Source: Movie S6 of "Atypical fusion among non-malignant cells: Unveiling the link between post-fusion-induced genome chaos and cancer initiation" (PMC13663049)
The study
The authors co-culture two populations of non-transformed human M13SV1 breast epithelial cells, one with H2B-mCherry and one with H2B-GFP (histone labels marking chromatin), select hybrid clones arising from spontaneous cell fusion, and follow them from early (4-6) to late (20-22) passages.

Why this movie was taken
It belongs to a set of live recordings following the fates of single hybrid cells. The format fits the Incucyte SX5 recordings: 20x objective, phase contrast (grey) overlaid with green (H2B-GFP) and orange (H2B-mCherry) channels; nuclei with both labels look yellow to orange. For these recordings, cells were synchronised by double thymidine block, reseeded, and imaged from 6-8 h after release, every 15 min for up to 72 h. One panel, 283 frames; no clock or scale bar is visible in the frames supplied. A black arrow in the first frame points to one cell, presumably the one to follow. The clone and passage are not stated for this movie.

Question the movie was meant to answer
What happens to the hybrid cell, its nucleus and any descendants over the recording?

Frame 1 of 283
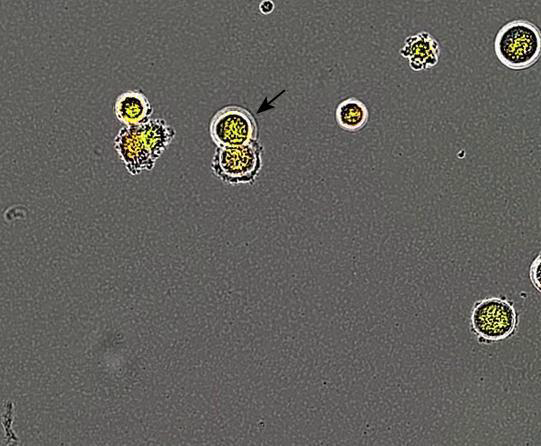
These are hybrid breast epithelial cells, each founded when an H2B-mCherry cell fused spontaneously with an H2B-GFP cell. Histone H2B is built into nucleosomes, so both labels mark chromatin, and a nucleus carrying both reports expression of the two parental transgenes. A fresh hybrid inherits roughly two parental genomes and two sets of centrosomes, so its mitoses risk multipolar spindles, missegregation or failed cytokinesis. The recording, about 70 h at one frame per 15 min, asks whether such a cell divides cleanly, stalls, becomes multinucleated or dies.

Nearly all the cells are still round and phase-bright, which fits recent reseeding: they have not yet rebuilt the adhesions and actin network that flatten an epithelial cell. Rounding alone therefore does not show mitosis, and no condensed chromosome plate is resolved. Several cells, including the arrowed cell's neighbour, have irregular, knobbly margins, probably early spreading or blebbing. The arrowed cell is smooth and touches that neighbour; they could be sisters, or cells that settled together, and one frame cannot tell. Both labels are present in the pair, with relatively more H2B-GFP in the arrowed cell. Cell size varies widely, perhaps reflecting differences in DNA content, though rounding and cell-cycle stage also contribute.

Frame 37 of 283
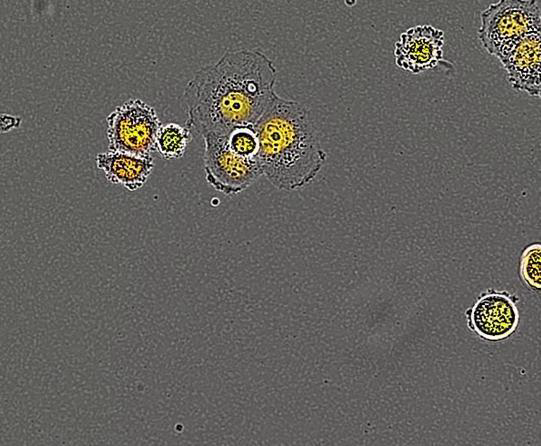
The arrowed hybrid divides in two, but not equally. It bulges and cleaves at about 0.75 h, two round bodies lie side by side by 1.5 h, and by 3 h both have flattened with one nucleus each. One daughter's nucleus has about 1.6 times the projected area of the other's at 3 h and about 1.5 times at 9 h, so they may have inherited unequal chromatin, although area and H2B signal do not count chromosomes. The movie's arrow returns at 3.5-4 h, pointing to the larger-nucleus daughter. A lone round cell nearby disappears, probably drifting off unattached.

Both daughters keep H2B-GFP and H2B-mCherry. They assemble adhesions and broad lamellae, and label-poor nucleoli show in their interphase nuclei.

The neighbour spreads more slowly, withdraws its margins by 7 h, is spherical at 7.25 h and cleaves into two at 8 h. One product has flattened by 8.5 h; the other is still round at 9 h, so it is slow to spread or damaged.

A large cell at the edge stays round to about 3.5 h, then flattens with what look like two nuclei by 9 h; whether it divided or is binucleate is unclear. Another stays round throughout, perhaps arrested or poorly attached.

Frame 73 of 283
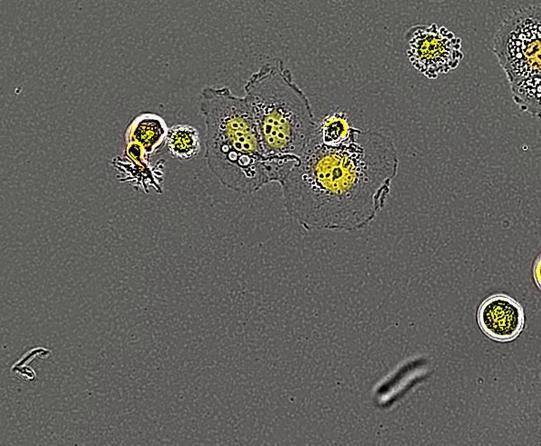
The two divisions now have different outcomes. The small round product of the neighbour's division spreads by 10.5 h, so it was a viable sister, not a damaged cell. The sisters first lie so close that they could pass for one binucleate cell, but by 18 h their nuclei have moved apart beneath separate lamellae, favouring completed cytokinesis.

One of the arrowed cell's daughters is probably dying. Flat at 12 h, it has collapsed into a lumpy, blebbing body by 13.5 h and then shrinks, its H2B signal compact and bright. It neither divides nor re-spreads over the next 4.5 h, arguing against mitotic rounding and for apoptosis, perhaps after missegregation, though nothing here shows the cause. Its sister spreads further around a single large nucleus.

In the separate cluster, one cell rounds by 12 h and stays round, suggesting mitotic arrest or early death, while its partner shrivels onto spiky retraction fibres. The cells at the edge accumulate vacuoles, probably from stress, so survival varies widely.

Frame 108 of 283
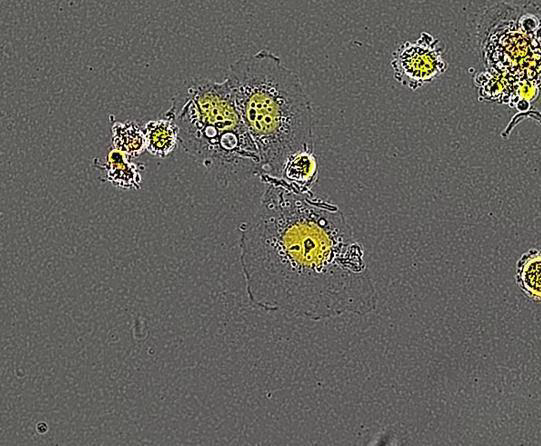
The surviving daughter of the arrowed hybrid is now motile. Between 18 and 26.75 h it crawls away from its collapsed sister and the neighbouring pair behind a broad lamella. It keeps one large nucleus with dark nucleoli, so it remains in interphase about 25 h after its birth, either in a long cycle or arrested. Its nucleus is bigger than those of the pair, perhaps through extra DNA, spreading or growth. The sister stays compact without re-spreading, which strengthens the case for death.

The neighbour's two daughters each stay mononucleate and in contact. Vacuoles enlarge beside one nucleus, but neither cell divides.

The rounded cell in the separate cluster did not simply stay round: it blebs at 19.5 h, partly re-attaches with spikes by 21 h, rounds again by 25.25 h and is shrunken and lumpy by 26.75 h. Mitotic slippage or failed cytokinesis followed by death is possible, but no chromosome figures show it. The vacuolated edge cell collapses after 25.25 h, probably dying.

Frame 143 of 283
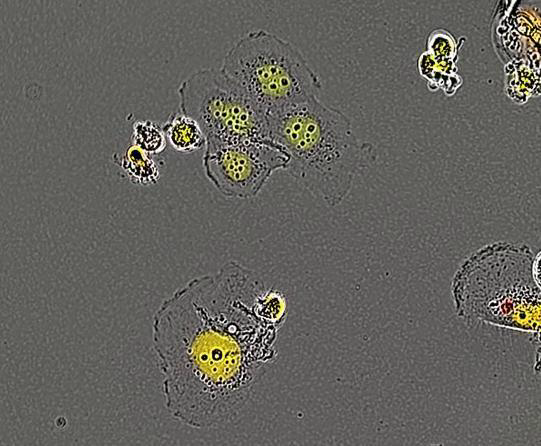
The neighbour's two daughters divide almost together. The vacuolated one rounds by 27.5 h, its chromatin displaced by a large vacuole; the other rounds at 28.5 h. Both cleave at about 29.25 h, some 21 h after birth, and by 32.5 h four cells have flattened bodies and nuclei with several nucleoli. These are probably bipolar divisions with completed cytokinesis, so hybrid state and vacuoles did not block cycling here. One nucleus from the vacuolated mother carries a narrow extension with its own nucleoli, a possible sign of imperfect segregation or just nuclear shape. The four spread into a small contiguous island.

The arrowed cell's surviving daughter stays in interphase, now about 34 h old. Its nucleus is larger, with stronger H2B signal, consistent with extra DNA or higher transgene expression and with delay or arrest. It keeps migrating, towing its shrunken sister by adhesive strands.

A lone cell near the edge, smooth and round since about 29.5 h, becomes pear-shaped and at 35.5 h breaks abruptly into blebbing, labelled lobes. This could be cleavage after a long mitotic arrest or apoptotic fragmentation.

A spread cell at another edge carries an mCherry-rich body beside its nucleus, perhaps lysosomal material, since mCherry tolerates acid better than GFP; a micronucleus is less likely but possible.

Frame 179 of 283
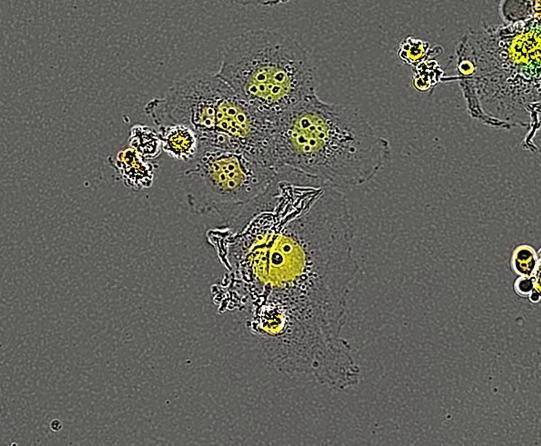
The arrowed cell's surviving daughter still has not divided, about 43 h after its birth, but it is far from inactive. It reverses course and crawls to the four-cell island, where its lamella meets the lowest cell from about 40 h. Its single nucleus gains about a fifth in area over these 9 h and keeps one dominant nucleolus. At 43.25 h a bundle of strands appears at full size within 15 min and is then attached across the cell, so it is probably landed debris rather than ruffles. The grooves over the nucleus at 37 and 44.5 h come and go, fitting overlying strands. A long G1 or G2, or arrest with continued growth, remain possible.

The island cells stay in interphase, about 15 h after division. In the cell nearest the remains of the separate cluster, the nuclear extension is set off by a groove by 44.5 h, so it may hold a second small nucleus. The two cells from one mother now show relatively more H2B-mCherry than their two cousins, although all four matched at 34 h.

The lone edge cell's lobes become two smooth round bodies by 36 h, which favours cleavage, but both bleb and condense by 37.5 h, so its products die.

The cell with the mCherry-rich body migrates to the dying cluster, towing a granular GFP-rich mass, probably debris.

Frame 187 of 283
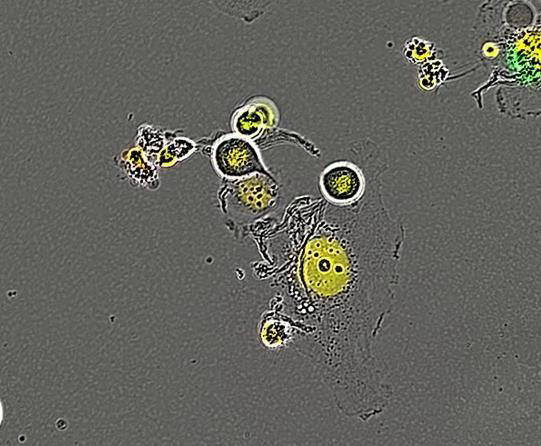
Three of the island's four cells enter mitosis within about an hour, some 16 h after their birth, a shorter cycle than their mothers' roughly 20 h. The uppermost withdraws its lamella at 45.25 h and is spherical by 45.5 h. The outer cell follows by 45.75 h, and the third, whose nucleus carried the small side lobe, is nearly round at 46.5 h, tethered by a tapering retraction tail. Their nucleoli vanish as the H2B signal tightens, consistent with chromosome condensation and nuclear breakdown. By 46.5 h the uppermost holds two adjoining labelled masses in a two-lobed outline, probably anaphase or telophase, about an hour after rounding; the partly out-of-focus lobe suggests a tilted division axis. The fourth cell draws in its margins but keeps its nucleoli, so it is still in interphase.

The arrowed cell's large daughter stays flat and in interphase, about 45 h after birth. The grooves across its nucleus clear by 45.25 h, revealing several smaller nucleoli beside the dominant one and fitting overlying strands. Its delay is therefore not shared by these neighbouring cells.

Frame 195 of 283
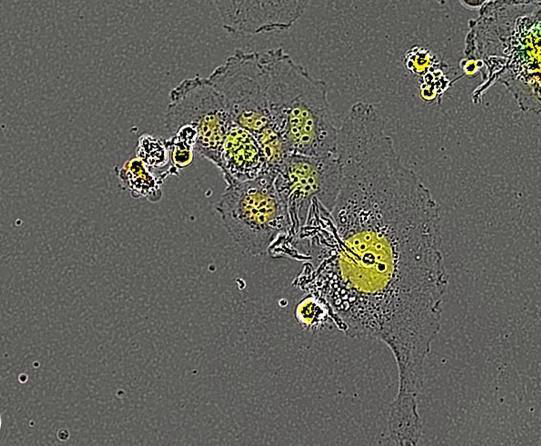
The three mitotic island cells now cleave, with different outcomes. The outer cell divides normally: two touching daughters appear by 46.75 h, about an hour after rounding, and by 47.25 h both have flattened with nucleoli restored.

The uppermost cell keeps two stacked, partly out-of-focus lobes, with a curved cleft between them, through 47.25 h, so it probably cleaved along a tilted axis. Its GFP-rich chromatin is then overlain and by 48.5 h looks like one large nucleus with many nucleoli; overlapping daughters, or two nuclei in one cell if the furrow failed, could both look like this.

The third cell, about an hour after rounding, splits abruptly at 47.5 h, probably into three. By 48.5 h three small, relatively mCherry-rich nuclei surround the uppermost cell's chromatin, which fits a multipolar spindle from extra centrosomes, though overlap hides how many cells separated. Their label ratio matches the third cell and differs from the uppermost's, arguing against one of them being the uppermost's daughter.

The fourth cell re-spreads undivided. The arrowed cell's large daughter stays in interphase, about 47 h after birth, gathering vacuoles and drawing out a narrow tail as it advances alongside the island.

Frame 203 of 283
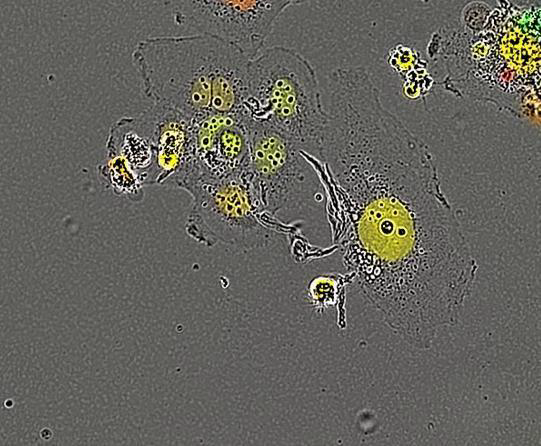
The island's disturbed divisions now show their products. Two of the third cell's three mCherry-rich nuclei settle side by side, a narrow seam between them, beneath one broad lamella, while the third lies apart. This fits a tripolar mitosis in which only one furrow completed, giving one binucleate and one mononucleate cell, though a faint boundary between the paired nuclei cannot be excluded. The uppermost cell's GFP-rich chromatin resolves from 48.75 h into two overlapping nuclei, one smaller, rounder and brighter; by 50.5 h the other curves around it as a crescent. This leaves either two stacked daughters, one slow to spread, or a binucleate cell.

The arrowed cell's large daughter remains in interphase, about 49 h after birth. Its tail thins to a thread and is gone by 50.25 h, probably as rear adhesions release. Its nucleus moves away from the island, the attached strands slide off it toward the facing margin, and some still tether it to the lowest cell and its shrunken sister.

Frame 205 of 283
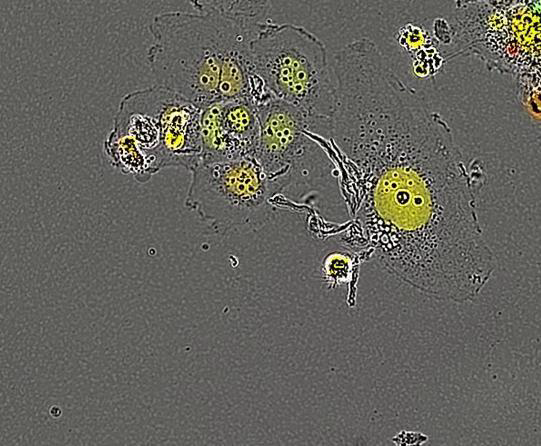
The uppermost cell's two GFP-rich nuclei change places quickly. Partly stacked at 50.5 h, they lie side by side by 51 h, one elongated and curved and the other smaller, rounder and brighter amid a patch of granules, both with nucleoli, so both are in interphase. Such movement within half an hour could come from cytoskeletal forces on two nuclei in one cell, or from a compact, poorly spread daughter shifting over or against its flat sister; the bent nucleus favours something pressing on it. No clear membrane between them decides this yet, and unequal size only hints at unequal segregation. The mCherry-rich pair keeps its narrow seam and shared lamella.

The arrowed cell's large daughter remains undivided, about 49.5 h after birth. Its lower margin retracts from a blunt point into a smooth arc while its nucleus shifts slightly away from the lowest island cell, probably as adhesions release and actomyosin pulls in that side. Vacuoles stay clustered beside the nucleus, and its strands persist.

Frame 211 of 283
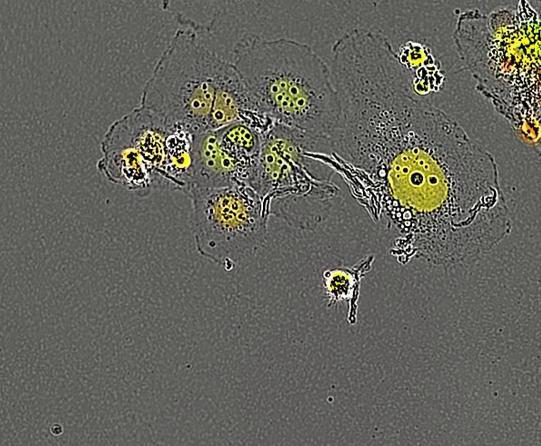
The arrowed cell's large daughter is breaking its connections as it migrates away from its shrunken sister, still in interphase about 51 h after birth. The strand reaching toward the lowest island cell lets go at the large cell's end by 51.75 h, then swings back against the island by 52 h, consistent with release of tension. The neighbouring island cell next pushes a thin ruffled lamella into the vacated gap, and the strand now lies across it, probably carried on its upper surface. The sister's tether has parted by 52.5 h, leaving a clear gap, while the thick strand bundle facing the island persists.

The large cell broadens its opposite margin. A drifting strand, probably cell debris, reaches that edge at about 52 h and soon lies inside it, as expected if the lamella spreads beneath it or actin flow pulls it inward.

Both paired sets of nuclei stay in interphase, and the mCherry-rich pair keeps its seam. The rounder GFP-rich nucleus now has a curved, phase-bright border along one side while its partner bends around it, which leans toward a compact daughter beside or within its sister rather than two free nuclei in one cell, without settling it.

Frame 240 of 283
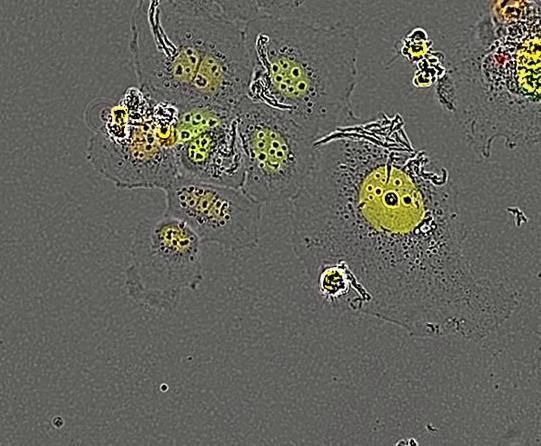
The fourth island cell, which drew in its margins but skipped the earlier round, now divides about 24 h after its birth. It is spherical by 53.75 h, stays round for some 2 h, twice as long as the outer cell, and cleaves into two at 55.75 h. One daughter flattens within an hour, the other by about 57.5 h, and a boundary then separates their nuclei. Cytokinesis is probably complete and the division looks bipolar, but the prolonged mitosis hints at slow chromosome attachment, and the daughter nearer the island has a large, elongated nucleus.

The smaller GFP-rich nucleus sits in a compact body with a curved border and granules, which circles its partner while the partner's nucleus bends into a crescent. This fits one daughter lying on or inside its sister (a cell-in-cell arrangement) at least as well as one binucleate cell. The mCherry-rich pair keeps its seam.

The arrowed cell's large daughter, still in interphase about 58 h after birth, repolarises. It retracts its old upper lamella and advances a broad new one until it meets its shrunken sister again. The strand bundle ends up behind the nucleus, while most large vacuoles disappear after 56 h, perhaps by fusion or emptying. Arrest grows more likely, though it evidently does not prevent migration.

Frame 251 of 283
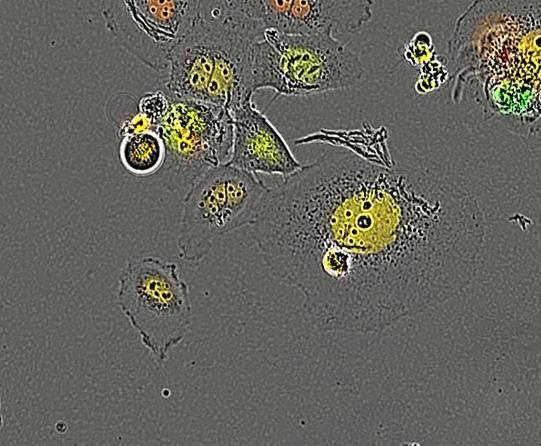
The island is entering another round of mitosis. The mCherry-rich cell probably born apart in the tripolar division draws in its lamella by 61.5 h and is spherical with condensed chromatin by 62 h. It is therefore viable and cycling about 14 h after birth, so any missegregation did not stop it. Two neighbours with GFP-rich nuclei, probably the outer cell's daughters, follow between 62 and 62.5 h: their margins retract and their nucleoli fade into grainy chromatin, fitting prophase about 15.5 h after birth. The paired mCherry-rich nuclei stay in interphase, while debris obscures the GFP-rich pair. One of the fourth cell's daughters crawls off alone; the nucleus of the other develops a deep groove, so it may be lobed or double. Cells with strongly mCherry-dominant nuclei arrive at the island's upper edge from outside the field, so they are immigrants, not descendants.

The arrowed cell's large daughter remains in interphase about 61 h after birth. Its body shifts toward its shrunken sister, which now abuts the nucleus, probably riding on the lamella. The strand bundle swings as a unit and is left in the gap, as attached debris would be.

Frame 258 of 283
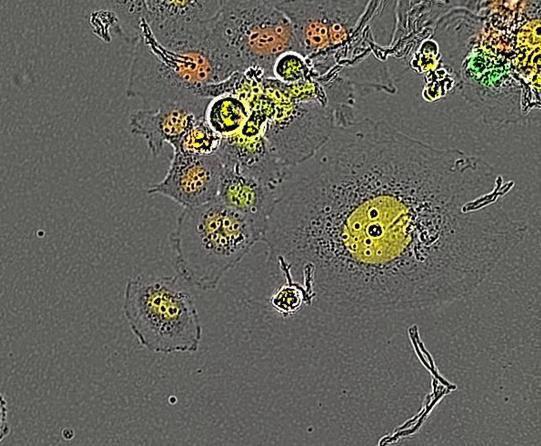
The island completes its next mitoses. The mCherry-rich cell from the tripolar division cleaves at 63.25 h, just over an hour after rounding, and by 64.25 h has two flattened daughters with nucleoli, so this division was probably bipolar despite its mother's. The two GFP-rich neighbours round by 63 h. The lower is two-lobed by 63.5 h and the upper by 63.75 h, and one daughter of each soon re-spreads.

The debris-covered GFP-rich pair draws up into one large rounded body by 63 h, as a binucleate cell or an enclosed pair of sisters would. By 63.5 h it breaks into unequal lobes, leaving a large round body beside smaller labelled ones. This fits a multipolar division, or two cells dividing together, and overlap blurs the count. The bodies come to lie over the mCherry-rich seam pair.

The fourth cell's daughter shows about three nuclear lobes separated by seams, so that division may not have been as clean as it looked. More mCherry-dominant immigrants crawl in along the upper side.

The arrowed cell's large daughter remains in interphase, about 63 h after birth. Its shrunken sister and the strand bundle abruptly leave the nuclear region by 64 h while debris drifts past, suggesting flow dislodged loosely held remains.

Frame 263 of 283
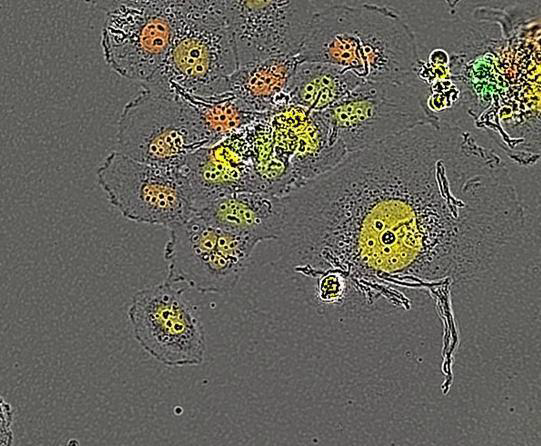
Most of the remaining mitotic hybrids leave mitosis and rebuild interphase nuclei. The round upper GFP-rich daughter flattens beside its sister by 64.75 h, and both nuclei show nucleoli, completing a bipolar division. On the island's outer side the two mCherry-rich sisters, granddaughters of the tripolar cell, advance broad lamellae, so both appear viable. The large round body beneath the debris shrinks at 64.5 h and is no longer distinct by 64.75 h; at least two GFP-rich nuclei with nucleoli later emerge at the debris margin. Its chromatin therefore did segregate, but overlap still hides the cell count and whether division was multipolar. The mCherry-rich seam pair is buried under these bodies and can no longer be told apart. A small bright body remains compact there, either a dying daughter or debris.

The arrowed cell's large daughter stays undivided, about 64 h after birth. Its shrunken sister and a strand move back toward its nucleus, probably on the lamella, so the flow had not removed them. A groove across its nucleus persists while nearby debris moves; a thin overlying strand and a shallow envelope wrinkle are both possible.

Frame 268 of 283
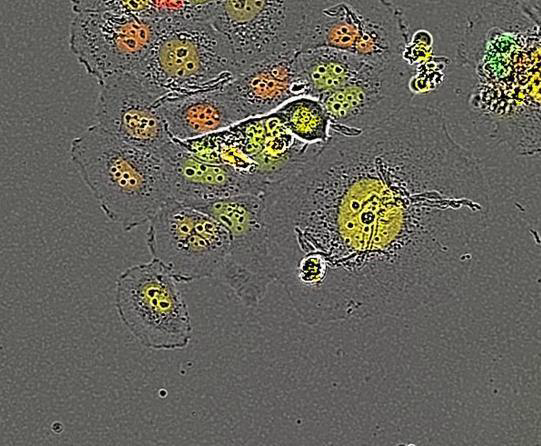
Another island cell contracts, probably to enter mitosis. At about 65.75-66 h its nucleus at the debris margin still has nucleoli beneath a broad lamella. From 66.25 h that lamella pulls in, and by 66.75 h the cell body is compact and phase-bright-edged, with grainy nucleolus-poor chromatin and a long tapered tail still anchored along its neighbours. This fits prophase and incomplete rounding, although no chromosome plate is seen and early death is possible. If it is mitotic, the cell cannot plausibly be a product of the division there three hours ago. It lies where the mCherry-rich seam pair was last seen, born about 19 h ago, and no other cell there now carries that pair, so it may be the binucleate product of the tripolar mitosis. Its more balanced label ratio argues against this, and overlapping GFP-rich bodies hide the lineage.

The lowest GFP-rich neighbour pushes out a ruffled protrusion beside the fourth cell's daughter, whose nucleus keeps its seamed lobes in interphase.

The arrowed cell's large daughter remains undivided, about 65 h after birth. A long strand swings around its anchored end, as expected for attached debris rather than a cell process.

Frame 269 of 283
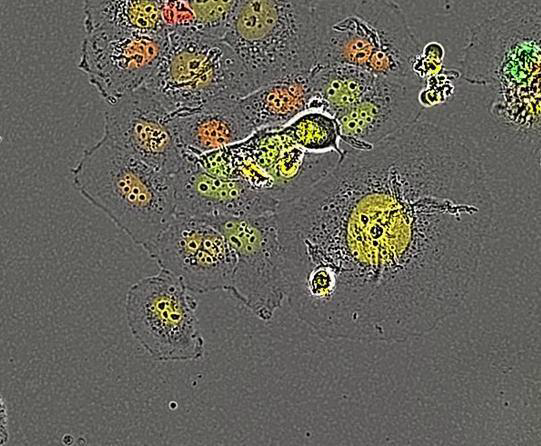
The contracting cell stays partly rounded over these 15 min, with its body still thick and phase-bright-edged, its tail anchored along its neighbours and a thin retraction fibre now clear at its far side. Its H2B signal remains grainy and becomes less sharply bounded, with no plate or separated masses. This still fits prophase or prometaphase, with actomyosin contracting while some adhesions hold, but the frame adds no proof of mitosis and early death remains possible. The compact labelled body against it changes from round to elongated without spreading, more like loose remains turning or being pulled than a recovering daughter.

The lowest GFP-rich neighbour's ruffled protrusion flattens and extends into a pointed lamella.

The arrowed cell's large daughter remains in interphase. The groove across its nucleus fades as the strand below becomes less distinct, which favours an overlying strand over an envelope wrinkle.

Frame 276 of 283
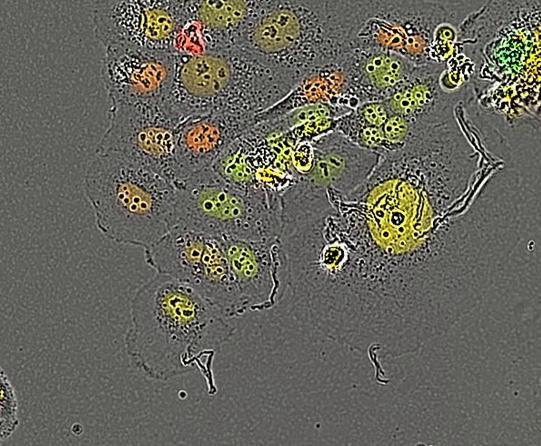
The contracting cell was in mitosis, and it probably divides abnormally. It is a smooth, rounded oval by 67.5 h, and at 67.75 h it shows three lobes: a small one pinched off at a narrow neck, and a large one indented by a second, shallower cleft. By 68.5 h the larger part is flattening and by 68.75 h it holds a tight cluster of about three rounded nuclei or nuclear lobes with nucleoli, so envelopes have re-formed. The smaller part keeps an elongated nucleus in a thick, compact body. This fits a multipolar spindle, of the kind extra centrosomes produce, in which one furrow completes and another fails, leaving one multinucleate or multilobed daughter; chromosomes lagging in a bipolar division are less likely to give the three-lobed outline. Paler GFP-rich interphase nuclei also emerge around the nearby debris, about four in all, so the GFP-rich pair's last mitosis probably yielded that many.

The fourth cell's daughter that crawled off spreads back into contact with the island.

The arrowed cell's large daughter stays undivided, about 67 h after birth, with attached strands still swinging over it.

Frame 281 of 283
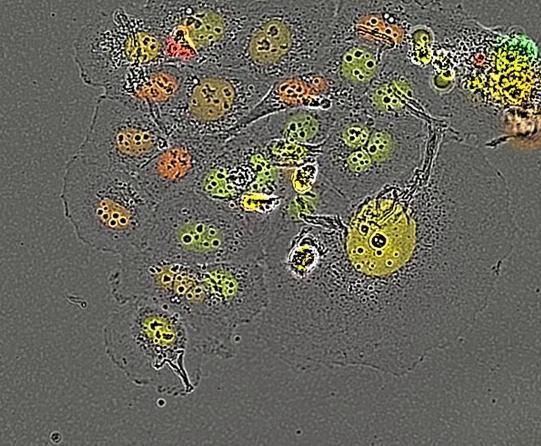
The abnormal division has left a multinucleate hybrid that survives so far. By 70 h, about 2 h after the split, its larger product has flattened into a thin cell holding three round nuclei, each with nucleoli. They touch but stay distinct, which favours three nuclear envelopes formed around separate chromatin groups rather than one lobed nucleus. The smaller product lies apart from it, so cytokinesis probably did separate two daughters, but it spreads poorly: its nucleus stays elongated, dense and partly overlain by debris, and its viability is uncertain. The paler round nucleus beside it belongs to another cell, already there during the split. A multipolar spindle with an incomplete furrow remains the best explanation. The compact labelled bodies at the debris site do not spread, as expected for remains.

The arrowed cell's large daughter is still undivided, about 69 h after birth, with a broad lamella and one very large, rounder nucleus. The long strand swings across it, and the grooves shift from the nucleus's side to its upper part along with the strand's attachment. They therefore probably come from overlying or pressing strand material rather than from a fixed envelope wrinkle, and fragmentation is unlikely.

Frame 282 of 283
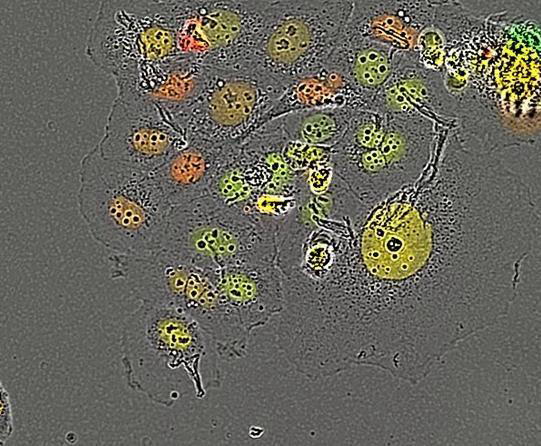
The hybrids stay essentially unchanged over these 15 min. All the cells and their debris shift together, so this is movement of the field, not migration. In the trinucleate cell the three nuclei keep their nucleoli, and they touch without merging. This again fits separate envelopes, and the cell tolerates them at least over the two hours or so since its abnormal division.

The arrowed cell's large daughter remains in interphase about 69 h after birth, with one dominant nucleolus, several small ones and a smooth nuclear outline. The grooves stay confined to the part of the nucleus where the strand attaches, as expected if the strand is pressing on or lying over it. Its sister is still compact and has not re-spread, consistent with death long ago. The large nucleus probably reflects growth without division, perhaps with extra DNA replication, but the H2B labels cannot measure ploidy or tell arrest from a very long cycle.

